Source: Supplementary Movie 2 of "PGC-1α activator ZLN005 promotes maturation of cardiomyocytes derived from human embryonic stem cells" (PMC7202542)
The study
The authors make cardiomyocytes from human embryonic stem cells (H7 line) with a chemically defined protocol. They treat them with the small compound ZLN005 (10 µM), reported earlier to induce the metabolic regulator PGC-1α, or with DMSO as control, on differentiation days 10 to 12. They then test the maturity of the cells, mostly around day 30.

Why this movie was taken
It is one of four movies cited together to show spontaneous beating in control and ZLN005-treated cultures. The caption is only the movie number, so it is unsure whether this file shows control or treated cells. It is a single panel with black bars at left and right and no printed labels, clock or scale bar. It appears to be a transmitted-light view of the culture with no fluorescent marker; the paper does not describe how it was filmed. Day of filming, magnification, frame interval and playback speed are not given. Of 352 frames, about 115 are distinct, so many are repeats.

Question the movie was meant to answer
Do the cells in this field move spontaneously, and if so, how regular is the movement and how is it distributed across the field?

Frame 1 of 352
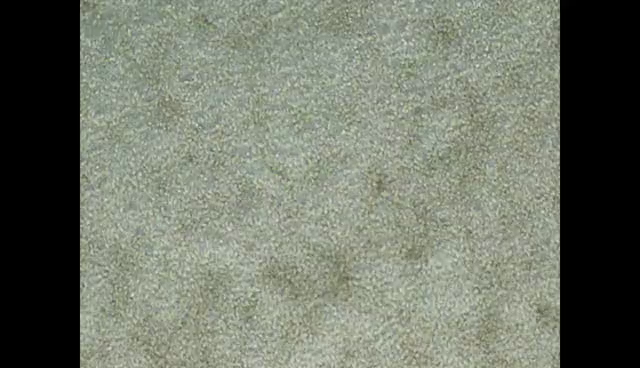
The stem cell-derived cardiomyocytes here appear to form a continuous, densely packed sheet: fine granular texture fills the whole field with no clear cell-free gaps, and the darker patches are probably places where cells pile up and scatter or absorb more light. Individual cell borders and sarcomeres cannot be resolved, and without a marker I cannot separate cardiomyocytes from any non-cardiac cells among them.

In other work, such cells beat without a pacemaker nerve because they remain immature: funny current, sodium-calcium exchange and weak inward-rectifier potassium current let the membrane drift to threshold. Each action potential opens L-type calcium channels, calcium release from the sarcoplasmic reticulum adds to the rise, and myosin pulls on actin until SERCA and the exchanger clear the calcium. Gap junctions pass the depolarisation on, so a well-coupled sheet should twitch nearly together, whereas poor coupling should give separate beating islands.

The movie asks which of these occurs, and how regularly. ZLN005, through PGC-1α, is expected to raise mitochondrial capacity and maturity, but this field may be treated or control. A single frame cannot show whether the sheet is relaxed or contracted, so it serves as the positional reference, with the dark patches as natural landmarks for tissue displacement.

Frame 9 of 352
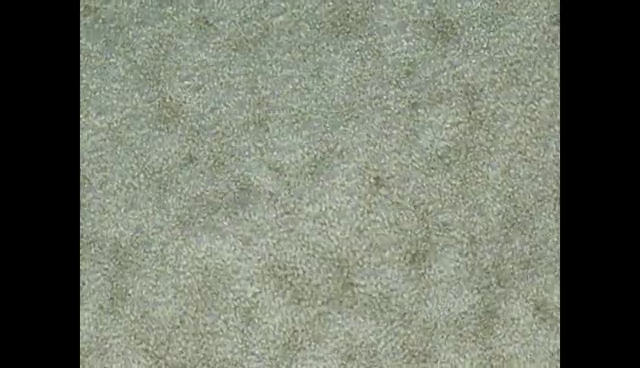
The sheet is already contracting, and the contraction moves through it as a band rather than seizing the whole field at once. At frame 1 a diagonal band of shortened, darker tissue runs through the lower-centre patch; by frames 6 and 9 it has moved on toward the lower right, so the patch pales, and a second band has reached the tissue left of centre. The whole field hardly shifts, so the dish has not moved.

Between the two bands the tissue is drawn out: the two small compact spots to the right of the patch separate by about 12% of their spacing by frame 9. Probably the cells within each band are the ones shortening and thickening, which would explain why they darken, while cells that have not yet contracted or have already relaxed are stretched by them. Transmitted light shows shortening but not calcium or voltage, so it cannot separate active from passive shortening cell by cell.

This revises the first note: the dark patches are only partly fixed pile-ups, because some of the darkness travels with the contraction.

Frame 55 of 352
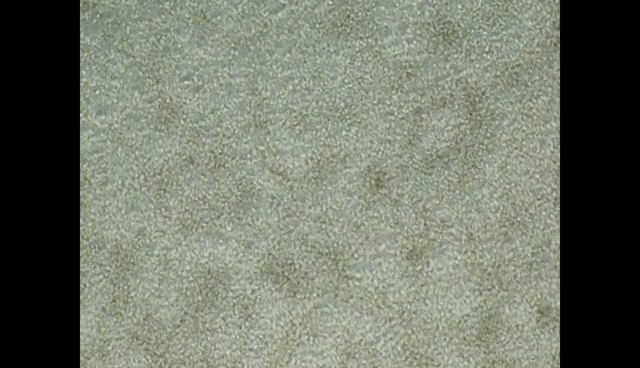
The sheet keeps beating as bands of shortening that sweep across it from the upper left toward the lower right. Three pass the centre of the field in this stretch, near frames 13, 25 and 52, and each darkens the tissue left of centre before the lower-centre patch. Frame 47 resembles frame 9 because a band again lies left of centre; by 55 that band has reached the patch, which is dark again. The cells return to place after each pass, so this is reversible contraction, not migration.

The opposite changes in the two regions therefore reflect one wave reaching them about 9 to 10 frames apart, and do not require separate pacemakers. Gap junctions probably carry the excitation onward, though mechanical pulling may help.

The beats are unevenly spaced: the first two bands follow each other closely and are thin, then after about 27 frames the third arrives broader and stronger. That fits cells that shorten less when reactivated before they have recovered. The picture nearly freezes from 14 to 21, so the first gap is the least certain.

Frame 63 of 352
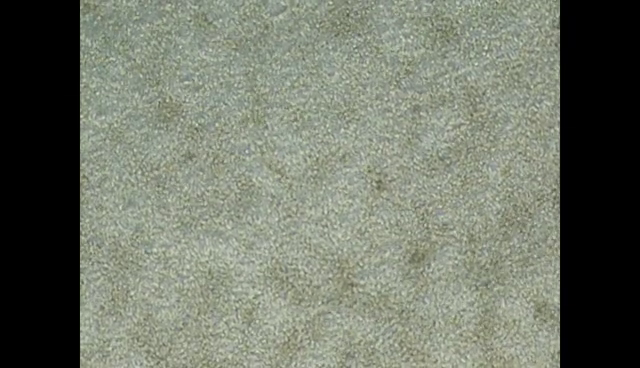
The third band completes its passage over the lower-centre tissue and moves on toward the lower right, so the local changes here are successive positions of one travelling contraction. Its front crosses the patch from left to right, darkening the left side before the right side by frame 58. It reaches the lower compact spot near 61, which darkens as the tissue around it draws together, and by 63 the band lies beyond it while the patch has paled.

The two compact spots are closest near 57, when the band lies across the tissue between them, and spread apart again to frame 63 once it has passed. This strip therefore shortens with the front and lengthens after it, as contracting cells would. By 60 another band is entering at the upper left, before the previous one has left.

In other coupled cardiomyocyte sheets excitation crosses a small field within tens of milliseconds. Here the contraction front takes close to 30 frames from upper left to lower right, about as long as the gap between beats, so it is slow relative to the beat; without a time scale no absolute speed follows.

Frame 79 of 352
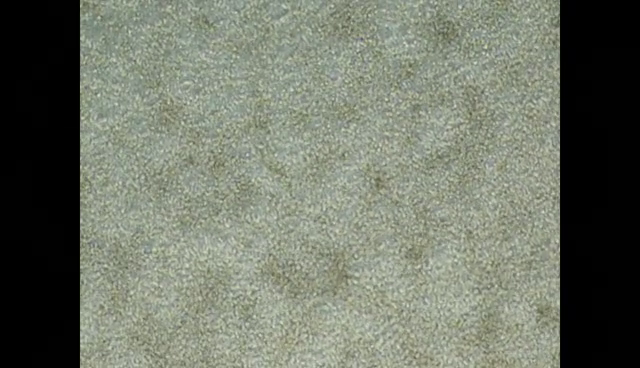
Two contraction bands now follow each other closely across the sheet. The first passes the tissue left of centre near frame 69, the centre near 73 and the lower-centre patch by 79; the second has entered at the upper left by about 69 and is nearing the tissue left of centre by 79, so both lie in view at once. Meanwhile the earlier band leaves at the lower right.

The strip between the two compact spots lengthens by about 6% to frame 71, as the front approaches from the upper left and draws the upper spot toward it. It then shortens when the front enters it near 76, and the patch regains its dark, compact right side only slightly later, because the front gets there later. So the shortening is probably active contraction within the strip, and the lengthening is passive stretch by cells already contracting upstream.

Darkness and shortening belong together here: tissue darkens as it draws together, probably because shortened cells are thicker. Each band of this close pair is thinner than the preceding single band, as expected if the cells have had less time to recover.

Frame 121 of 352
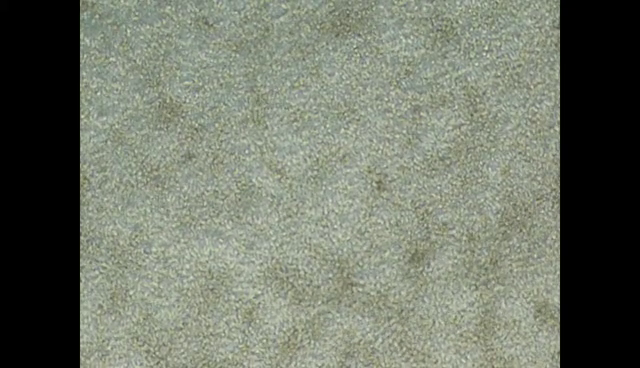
The sheet continues to beat in travelling bands, and the timing begins to repeat as a group. The second band of the close pair passes the centre near frame 82 and leaves; after a pause of about 27 frames a single strong band follows, reaching the tissue left of centre near 106, the centre near 109, the lower-centre patch at 114 and the lower right by 121. Another has entered at the upper left by about 116.

At the centre the gaps so far run about 12, 27, 21, 9 and 27 frames, so a short, long, middling order seems to be recurring. Such grouped beating could arise if some impulses from a faster source fail to conduct, or if two sources or a circulating wave feed this tissue; the movie shows only the mechanical result.

The compact patch therefore returns more often than its clearest views suggest: it also shortened near 87, between frames 79 and 114. The long pause leaves the middle of the field pale and stretched near 99, and the band that follows is broad, consistent with cells that have relaxed and recovered more fully.

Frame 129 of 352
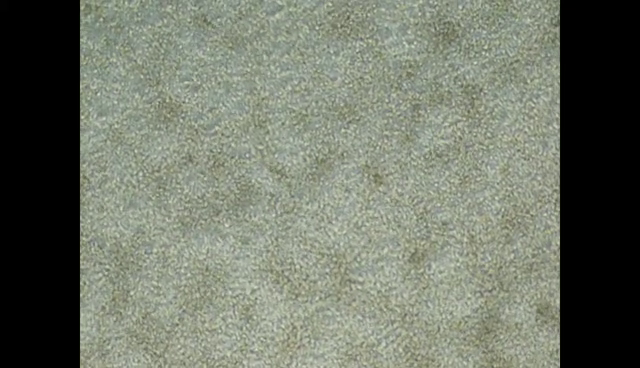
The next contraction band crosses the upper left half of the sheet, stretching the tissue ahead of it. As the previous band leaves at the lower right, this one reaches the tissue left of centre near frame 127, which darkens, and lies just short of the centre at 129. The strip between the compact spots lengthens from about 80 to about 87% of the way to its longest extent in this movie's earlier cycles, with the upper spot drawn toward the oncoming front while the strip itself has not yet begun to shorten.

The lower-centre patch fades for the same reason: it lies between two bands, relaxed or stretched, and its turn has not come. Separated regions therefore change together because one band leaves as another arrives, not because they contract at once.

This band follows the last by about 21 frames left of centre, the middling gap of the short, long, middling order seen before, so the grouping has now nearly repeated. A further band is already appearing at the upper left edge at 129, soon after this one, as the close pairs did earlier.

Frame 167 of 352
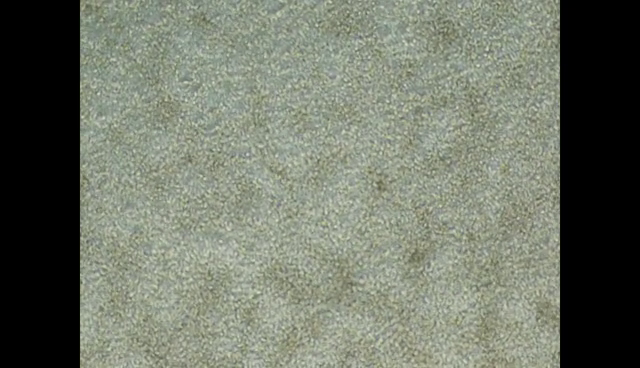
The sheet's orderly wave pattern changes here: the bands of contraction bend, crowd together and arrive from a shifted direction. The band seen at 129 passes the lower-centre patch near 135 and leaves toward the lower right. A weaker, more upright band follows at the centre near 143, and a third, curved band sweeps down from the upper left, reaching the centre near 159 and the patch near 163. At 167 yet another enters steeply at the upper left.

The second and third bands are about 18 frames apart left of centre but only about 8 apart at the upper right, where they form a fork and nearly merge. So the third moves into tissue that has just been activated; probably conduction is uneven there, or the source of the waves has moved. A wave circulating outside the field, or competition between two sources, could each do this.

Gaps at the centre are now about 13 and 16 frames, which breaks the short, long, middling grouping. The strip between the compact spots shortens near 135, 151 and 164, once with each front, and lengthens between them, least before the weak second band. Frame 148 looks mixed because it catches two fronts at once.

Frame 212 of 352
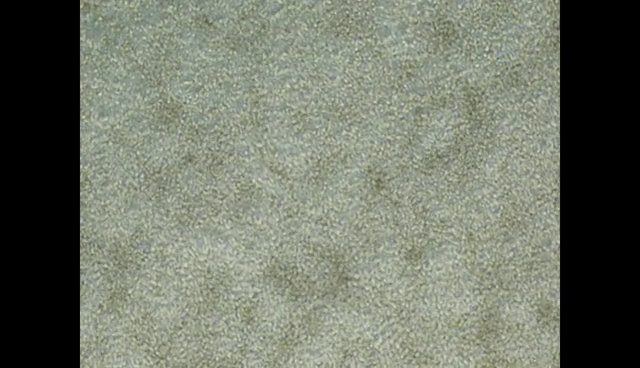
After the disturbed stretch, two well-separated contraction bands cross the sheet. One passes the tissue left of centre near frame 178, the centre near 184 and the lower-centre patch near 187 to 189, and lies toward the lower right by 197. The next follows left of centre near 204 and reaches the patch at 212. A third has entered at the upper left by about 210. The two full passages are about 25 frames apart at the centre, as was the gap before the first.

The fronts now stand more upright than in the early part of the movie and travel more sideways, still toward the lower right. The tissue is the same, so the shift is unlikely to be a fixed mechanical path; probably the waves now reach the field from a different place.

The strip between the compact spots lengthens ahead of each front, to about 180 and again to 207, and shortens as the front crosses it, at about 191 and by 212. The upper spot is drawn toward the oncoming band and then follows it, which is local contraction; elastic recoil alone would not carry the shortening across the field in order.

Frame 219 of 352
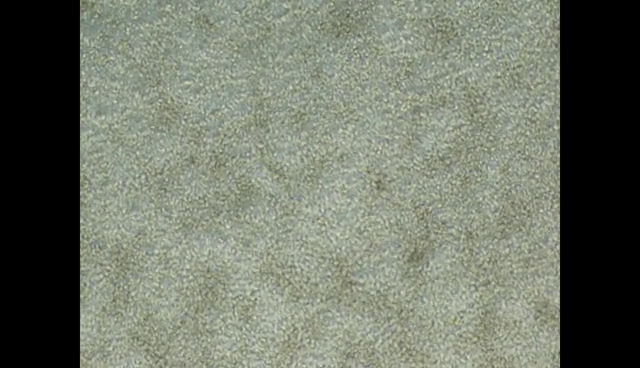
The contraction band moves off the lower-centre patch and across the lower compact spot, while the next band is already close behind. The left part of the patch pales first and its right side persists longer, because the band travels from left to right; the lower spot darkens near frame 218 as the shortened tissue reaches it. The compact spots are closest near 215, when the band lies between them, and have begun to separate by 219.

The following band passes the tissue left of centre near 217, only about 13 frames after the last, so the sheet has returned to a short gap after two long ones. Two fronts are in view together, and the pale tissue between them is being lengthened.

Probably the cells ahead relax and are stretched just as the next wave arrives, giving them little rest. Whether the close beat starts from the same source as the one before it cannot be seen, because both enter from beyond the upper left.

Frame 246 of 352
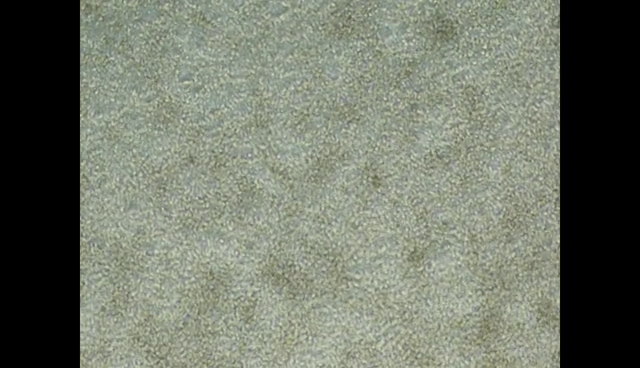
Two contraction bands cross the sheet in this stretch, after gaps of about 14 and 22 frames at the centre, so the beating is uneven rather than steady. The first passes the centre near frame 223, darkens the lower-centre patch by about 225 and reaches the lower compact spot near 231, where dark tissue extends upward along the front. The second enters at the upper left near 228, passes the tissue left of centre near 238 and the centre near 245, and is arriving at the patch by 246.

The bands now stand still more upright and run nearly straight across from left to right, only slightly downward. They also lie closer together than early in the movie, so two are often in view. That is expected when beats come faster while the front's speed changes little.

The upper spot is pulled toward each oncoming front, near 225 and again by 246, and follows it once it has passed, so its intermittent shift marks each beat. The compact state at 223 to 225 was thus a complete extra contraction, not a half-step of a longer cycle.

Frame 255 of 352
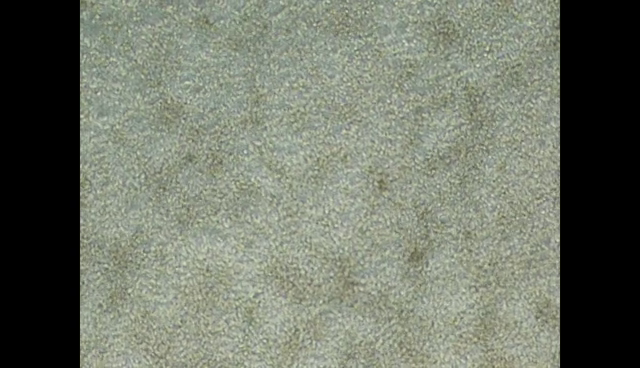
The contraction band crosses the lower-centre patch and the strip between the compact spots, then moves on toward the lower right. The patch darkens on its left and then its right by frame 249, and the lower spot darkens near 255 as the front reaches it; this is one front passing from left to right. Dark tissue extends upward from the lower spot because the front is a long, nearly upright band.

The two spots draw together by about 8% between 246 and 252, exactly as the band lies between them, so this is probably active shortening of the strip's own cells, with the upper spot following the front. By 255 they have just begun to separate again.

Another band has entered at the upper left by about 250, before this one has left. The waves therefore keep arriving faster than the field clears them, and some part of the sheet is shortened at every moment; there is no rest shared by the whole field.

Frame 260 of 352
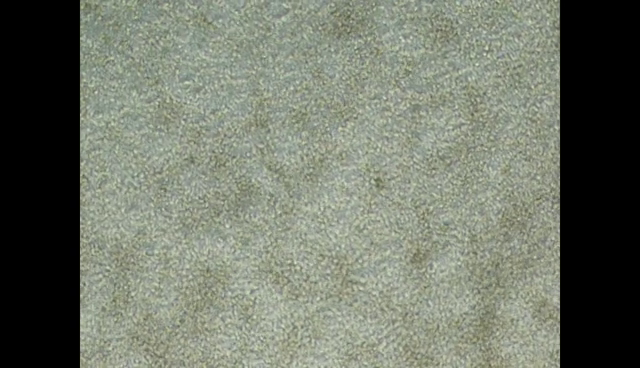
The tissue between two contraction bands is being pulled out from both sides. The band that crossed the compact spots is moving off to the lower right by frame 260, while the next has reached the tissue left of centre near 258. The strip between the spots lies between them and lengthens by about 6% from 255 to 260, as the upper spot turns back toward the oncoming front and the lower spot is still displaced toward the departing one.

The lower-centre patch pales because its cells have relaxed and are now stretched, while the tissue left of centre and along the lower right darkens together because it lies within two different bands about half a field apart. This is coupling by propagation, not simultaneous contraction of the whole sheet.

The new band reaches the tissue left of centre about 20 frames after the last one, which passed there near 238. Probably each region gets only a brief relaxed period before it is stretched and then activated again.

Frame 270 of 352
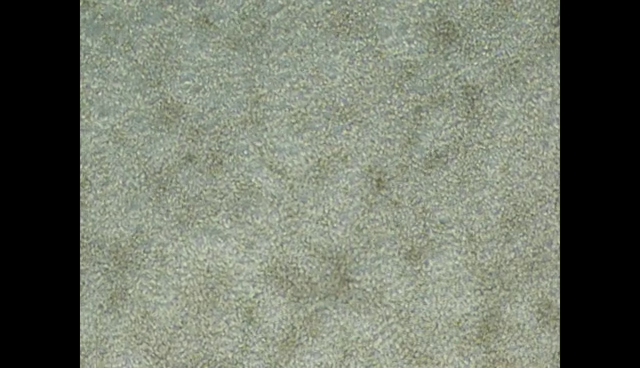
The next contraction band sweeps from the tissue left of centre over the lower-centre patch, so the patch re-forms as its own cells shorten. The front passes the centre near frame 265 and crosses the patch from left to right between 265 and 270, as in earlier passages, while tissue left of centre pales behind it and the preceding band leaves at the lower right.

The strip between the compact spots is longest near 264, just ahead of the front, and has shortened by about 8% at 270 with the front inside it. Its closing is therefore probably active, not simply recoil. The lower spot looks faint because the front has not yet reached it.

The patch was last shortened near 248, about 19 frames before, while the centre's recent gaps are about 14, 22 and 20 frames. No extra beat falls between these two. A further band enters at the upper left near 266, only about 16 frames after the last one entered.

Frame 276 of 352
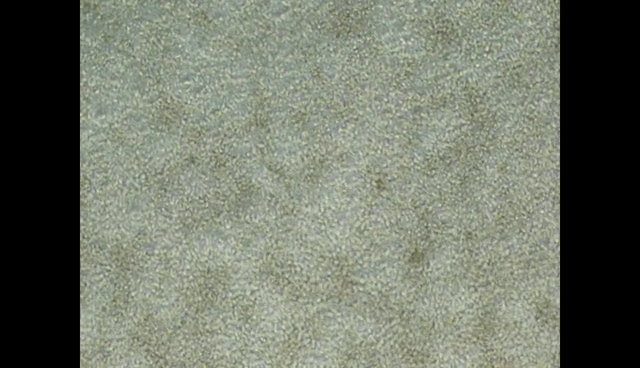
The contraction band moves off the lower-centre patch and over the lower compact spot, while the next band closes in behind it. The left part of the patch pales by 273, and the lower spot darkens near 274 with dark tissue extending upward along the front, as it did at 255. The strip between the spots is shortest near 273 and has begun to lengthen by 276, so its cells are passing from shortening to relaxation.

Tissue left of centre darkens by 276 because the next band passes there near 274, about 16 frames after the one before. That is shorter than the preceding gap of about 20 frames, so the sheet is speeding up again.

The lower spot's apparent change of position is partly a change of contrast, since it darkens and changes outline as the front reaches it; the spacing between the spots is the better guide.

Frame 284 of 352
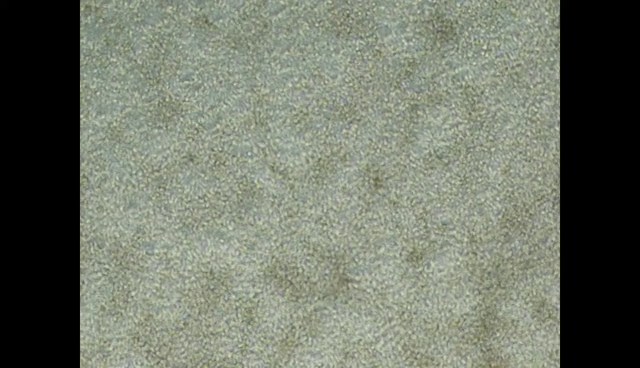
The following contraction band reaches the lower-centre patch sooner than the last, so this is an early beat. It passes the centre near frame 281 and fills the patch from left to right by 284, about 16 frames after the previous passage. The strip between the compact spots lengthens to about frame 279 as the front approaches, with the upper spot drawn toward it, and starts to shorten by 284. Probably cells in the band contract and stretch those ahead of them, as in earlier beats.

The darkening toward the lower right belongs to the band ahead, which is leaving there.

A new band is entering at the upper left by 283, and it lies flatter than the upright ones before it. Its different angle suggests that the waves are again arriving from a shifted direction, as they did around frames 143 to 159. A moving source outside the field, or a second source, would both fit.

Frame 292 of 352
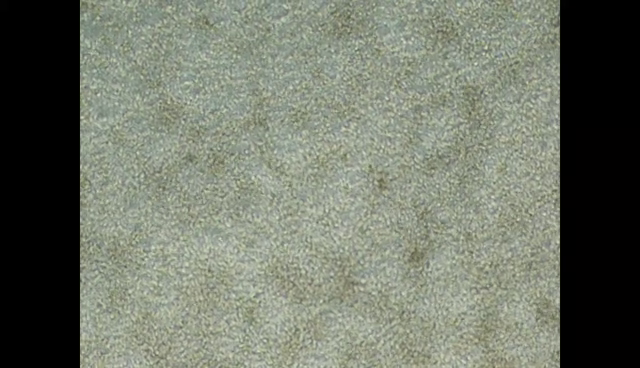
The upright contraction band crosses the compact spots while a flatter one descends behind it from the upper left. The spots are closest near frame 288, with the front between them, and the lower spot darkens and its dark tissue extends upward as the front reaches it toward 291. By 292 the strip is just starting to lengthen. Probably the strip's own cells shorten as the front passes.

The lower-centre patch becomes diffuse because the band has moved on from it. The darker tissue left of centre at 292 is the flatter band approaching; the upper right is darker because the upright band is passing there.

The two fronts are not parallel: they lie far apart on the left of the sheet and close together toward the upper right. The same crowding was seen near 151 to 156, so it is a recurring feature of this sheet. It would leave the upper-right cells little time to recover between beats.

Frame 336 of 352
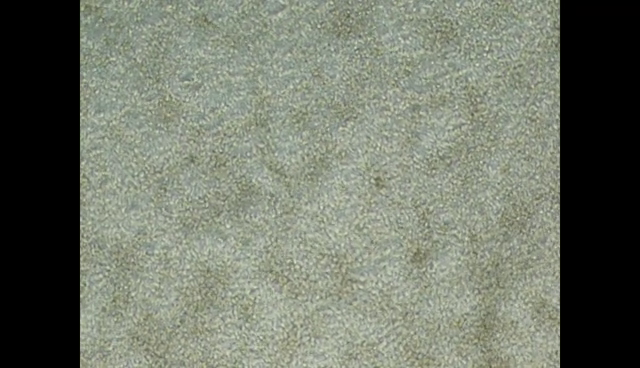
The sheet goes on beating in travelling bands, and their direction swings twice in this stretch. The flatter band sweeps down through the tissue left of centre near frame 295, the centre near 298 and the lower-centre patch near 303, and leaves at the lower right near 309. At the upper right it follows the upright band before it by only about 9 frames. An upright band then enters from the left, passing left of centre near 312, the centre near 319 and the patch near 320 to 321. A third passes left of centre near 332 and is nearing the centre at 336.

The gaps at the centre are about 17 and 21 frames, and left of centre about 17 and 20. The swing in direction accompanies uneven timing, as around 143 to 167, which fits a wandering circulating wave or two competing sources better than one steady pacemaker; neither can be seen.

The strip between the compact spots lengthens ahead of every front, by 297, 318 and 336, and shortens near 303 and 324. At 314 it is still lengthening, which is why it looks less stretched then. The cells keep their places throughout.

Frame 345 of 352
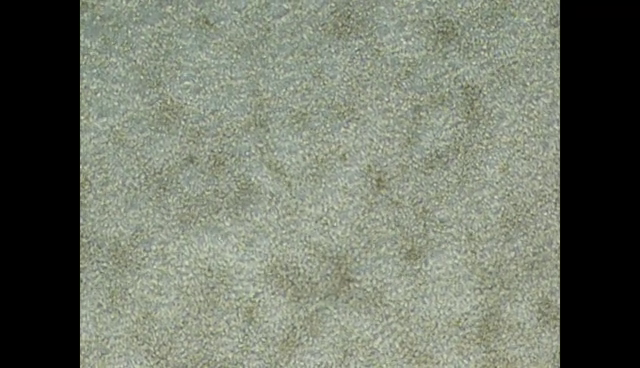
Another contraction band crosses the middle of the sheet, completing one more spontaneous-looking beat. It passes the centre near frame 339 and crosses the lower-centre patch from left to right at about 341 to 344, while the band ahead leaves at the lower right and the tissue there pales. By 345 the patch is already weighted to its right side as the front moves on.

The strip between the compact spots is longest near 340, just ahead of the front, and about 8% shorter at 345 with the front inside it. The upper spot is first drawn toward the front and then follows it. The lower spot is still faint because the front has not arrived. Active shortening in the strip is therefore more likely than recoil alone.

The left-then-right order now needs no special explanation, since it is the front's direction of travel. A further, flatter band enters at the upper left near 338, about 17 frames after the one before. The contraction front is clear, but the electrical wave that probably leads it is not seen.

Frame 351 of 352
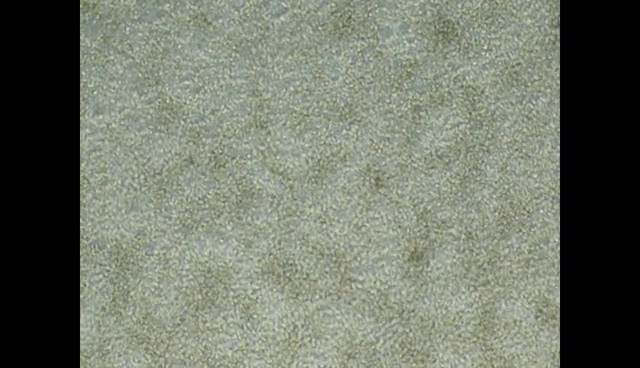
The recording ends with the sheet still beating. The contraction band leaves the lower-centre patch and crosses the lower compact spot near frame 348, which darkens, while the next band passes the tissue left of centre near 347, about 15 frames after the last. By 351 the patch is diffuse because it lies between the two bands, and the strip between the compact spots is lengthening again as the new front approaches.

The new band is flatter than the one it follows, and the two crowd together toward the upper right, as twice before.

Taken together, the cells stay in place and shorten in bands that travel from the upper left toward the lower right, at intervals that range from about 10 to 27 frames and with a direction that drifts. This is probably conducted contraction fed from beyond the field. Its true rate and speed need a time scale, and nothing here shows whether the culture received ZLN005 or DMSO.

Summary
The stem cell-derived cardiomyocytes form a dense sheet that beats throughout the recording, apparently spontaneously. In immature cardiomyocytes elsewhere, drifting membrane potential triggers calcium entry and release, myosin shortens the cell, and calcium clearance lets it relax, while gap junctions pass the excitation on. Only the mechanical result is visible here.

The contraction travels. Bands of shortened, darker tissue cross the field from the upper left toward the lower right, darkening the tissue left of centre first (47, 106, 178, 258, 332) and the lower-centre patch about 7 to 11 frames later (57, 114, 187, 267, 342). Cells ahead of a front are stretched, then shorten as it passes, then lengthen again: the spacing of two compact spots swings between about 6% below and 8% above its average. The cells stay in place, so this is contraction, not migration.

Early fronts are diagonal, and two close beats are followed by a long pause and a strong beat. From about 129 to 167 the fronts bend and crowd, and afterwards they stand more upright, run more sideways and come faster. The direction swings again near 284 to 312 and at the end.

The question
The cells do move, with rhythm, over the whole field: displacement is similar in nearly all regions. No stimulation is described, but the movie cannot exclude it.

The beating is not strictly regular. Eighteen fronts pass the centre between frames 13 and 339, at gaps of about 10 to 27 frames (average about 19). Repeated frames blur each gap by about 3 frames, too little to explain this range. Gaps near the start run 12, 27, 21, 9, 27, 21; later most lie between 14 and 22.

Movement is spread as a travelling wave, not a joint twitch. A front takes close to 30 frames from upper left to lower right, longer than most gaps, so two are often in view and the field has no shared rest. In the paper's other transmitted-light movie, fronts cross in about 9 frames, about 36 frames apart with quiet pauses between. Frame times and magnifications are not given, so neither can be turned into a true rate or speed. Which of the two is treated is unknown.

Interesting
First, the fronts may come from a wave circulating outside the field, or from competing sources, because their direction wanders, their timing is uneven and the tissue never rests. In hiPSC-cardiomyocyte tissue rings, re-entrant waves arise spontaneously (PMC7070090). Confidence is low to moderate, since no rotation centre is seen. Wide-field voltage imaging of the whole well would find the source.

Second, conduction may be slow here. In other work, human embryonic stem cell-derived sheets conduct at about 35 mm/s on day 18 and up to 120 mm/s by day 28 (PMC5339708), so slow fronts could mean immaturity, poor coupling or incomplete recovery between close beats. The contraction front is not a perfect stand-in: in spontaneously beating sheets contraction did not always start in the order of excitation (PMC7511828). Confidence is moderate that the mechanical front is slow relative to the beat, low for the cause. A scale bar, frame times and voltage imaging with connexin 43 staining would test it.

Third, beats that come soon after another are weaker: the local swing in area is roughly halved when the gap is under about 12 frames, compared with gaps above 17. Probably calcium stores and excitability have not recovered, though the tissue may also simply not have relaxed. Confidence is moderate for the trend, low for the mechanism. Pacing at set intervals with calcium imaging, in identified ZLN005 and DMSO cultures, would separate these.

